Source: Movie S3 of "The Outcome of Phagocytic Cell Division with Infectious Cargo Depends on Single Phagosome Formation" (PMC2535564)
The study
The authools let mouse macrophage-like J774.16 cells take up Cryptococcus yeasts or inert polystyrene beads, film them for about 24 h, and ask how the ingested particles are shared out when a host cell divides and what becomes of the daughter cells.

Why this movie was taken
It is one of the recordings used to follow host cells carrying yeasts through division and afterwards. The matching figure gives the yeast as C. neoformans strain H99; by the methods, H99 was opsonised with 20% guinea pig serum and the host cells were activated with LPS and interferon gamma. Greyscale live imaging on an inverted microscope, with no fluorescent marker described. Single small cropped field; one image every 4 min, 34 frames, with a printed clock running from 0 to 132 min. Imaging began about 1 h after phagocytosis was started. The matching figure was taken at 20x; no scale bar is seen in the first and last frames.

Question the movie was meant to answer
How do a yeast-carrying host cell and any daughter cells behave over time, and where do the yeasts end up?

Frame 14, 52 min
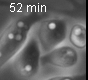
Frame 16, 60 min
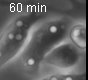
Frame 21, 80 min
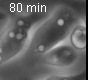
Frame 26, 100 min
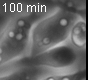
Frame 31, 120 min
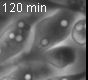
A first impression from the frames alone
Sister macrophages that had nearly cleaved and respread appear to become one cell again about 40 min later, pooling their yeasts. Seen: two bodies with their own curved rims from 20 min and a pale border between them at 52 min. At 56 min there is partial continuity, and at 60 min a single long body with no border. No cleft reopens through 132 min, while the border with the yeast-free neighbour largely persists, so general blur does not explain the loss. Inference: this is either fusion of separated sisters or late regression of a furrow through a retained bridge. Either would undo the one-to-one sharing of yeasts and could give a binucleate host. It matters because a division count made at 20-50 min would give the opposite answer from one made at 60 min.

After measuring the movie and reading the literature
Two sister macrophages carrying yeast merge again
In one filmed case, a mouse macrophage-like cell carrying two yeasts divides so that each daughter gets one, and about 36-40 minutes later the two daughters appear to become a single cell again holding both yeasts, an event the authors themselves published as daughter-cell fusion.

What this movie cannot test comes first: it has no membrane, nuclear or midbody label, so shared cytoplasm, two nuclei and the route of rejoining are inferred.

What is seen is one case. A macrophage-like cell with two yeasts cleaves between 12 and 20 min, each daughter taking one yeast. The daughters spread with a pale border between them until 52 min. At 56 min the border is broken at its upper left; at 60 min there is one long cell.

The height of the bright border between the two yeasts averaged 29 grey levels at 28-52 min, was 55 at 56 min, and at most 3.8 in all 19 frames from 60 to 132 min. In the same frames the border between the upper sister and the yeast-free neighbour stayed (84 before, 94 after), and the weaker one between the lower sister and the neighbour also stayed (19-80 after). Sisters that remain apart in Movies S4 and S1 scored 87-151 and 16-83 in 19 of 19 sampled frames. Two dark areas of 227 and 295 pixels became one of 613-642. Blur and splicing are excluded.

Some measurements go the other way. The joined dark area later falls to about 340 pixels, so thinning or loss of part of one cell is possible. One of seven lines still scores 13-24 at 60-68 min. Touching rounded sisters at 16-20 min also score near zero. I therefore put true rejoining of this pair at about 80%.

Fusion of separated sisters and reopening of an unfinished cytokinesis would look alike here. A lingering bridge at this time is ordinary (established knowledge), and late furrow reversal has been filmed in another cell type; the pale gap of about 30 min argues for real separation. I treat the two as close to even.

The event is not new. The source paper's Figure 5A is this sequence, arrowed at 56 min as fusion, and its tables give fused daughters for H99 at 7-8% after two-sided sharing, none for beads, but none for several yeast groups either. The discussion suggests altered membranes. Fusion of infected macrophages was already described in 2007, and failed cytokinesis around cargo is known for Salmonella.

Rejoining was seen in 1 of the paper's 4 movies, chosen as examples; no rate or cause follows. What remains is a small caveat, that the passages read do not weigh unfinished abscission against fusion. Filming with a midbody and nuclear marker would settle it. The first reader saw the picture correctly and named both routes, but this is the published purpose of the movie, so I score it low.

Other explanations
1. Two intact cells pressed together or overlapping, halo lost on flattening (about 15%). For: no membrane label; dark area halves later; near-zero scores at 16-20 min between touching sisters. Against: 19 of 19 frames without a border, smooth common outline, persisting neighbour borders, S1 and S4 sisters keep borders.
2. The lower yeast passes to the upper cell while the lower cell thins out or withdraws (about 5%). For: this yeast moves toward the other; dark area falls from 613 to about 340 px; grey zone at lower left. Against: the whole joined dark body is present at 60-72 min, before most of that movement, and no separate empty cell is seen leaving.
3. Focus or display change (under 2%). Against: sharpness 6.17 vs 5.84, neighbour borders kept.
4. Splice or repeats (under 1%). Against: frame differences 6.7-13.9, continuous clock.
5. The neighbour fuses instead (unlikely). For: its dark tip touches the lower sister at 48-56 min, and single lines at that border drop as low as 1.9. Against: median score 19-80 for the lower-sister border and 60-108 for the upper-sister border after 60 min.

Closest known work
Nearest: PMC2535564 (source, opened): the same event in the same movie, called fusion. Left as new: nothing in the observation; only the unweighed question of route.
PMC1988836 (opened in passages): Cryptococcus-infected macrophages fuse and share or pass yeasts; same yeast genus and host type, but not described as sisters.
PMC4936369 (opened in passages): Salmonella colonies in the cleavage plane make the furrow collapse, giving binucleate hosts; similar end state, but cargo sits in the furrow, whereas here each yeast lies away from it.
PMC2669054 (opened in passages): furrow reversal up to the end of constriction in sarcoma cells; no infection.
PMC7461040 (opened in passages): review citing incomplete cytokinesis in osteoclasts; no yeast.

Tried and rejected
Single-line profile between yeasts: tracker jumped to a halo at 88 and 96 min; replaced by seven lines with those positions corrected by hand. Dark area at grey level 95: leaks into the background (2167 px at 56 min), so only level 85 is used. Midbody or nuclei by eye: not resolvable. Border score in S2: not run; yeasts crowd the line, so judged by eye. Six literature searches for later reports of infected sister macrophages rejoining gave none.

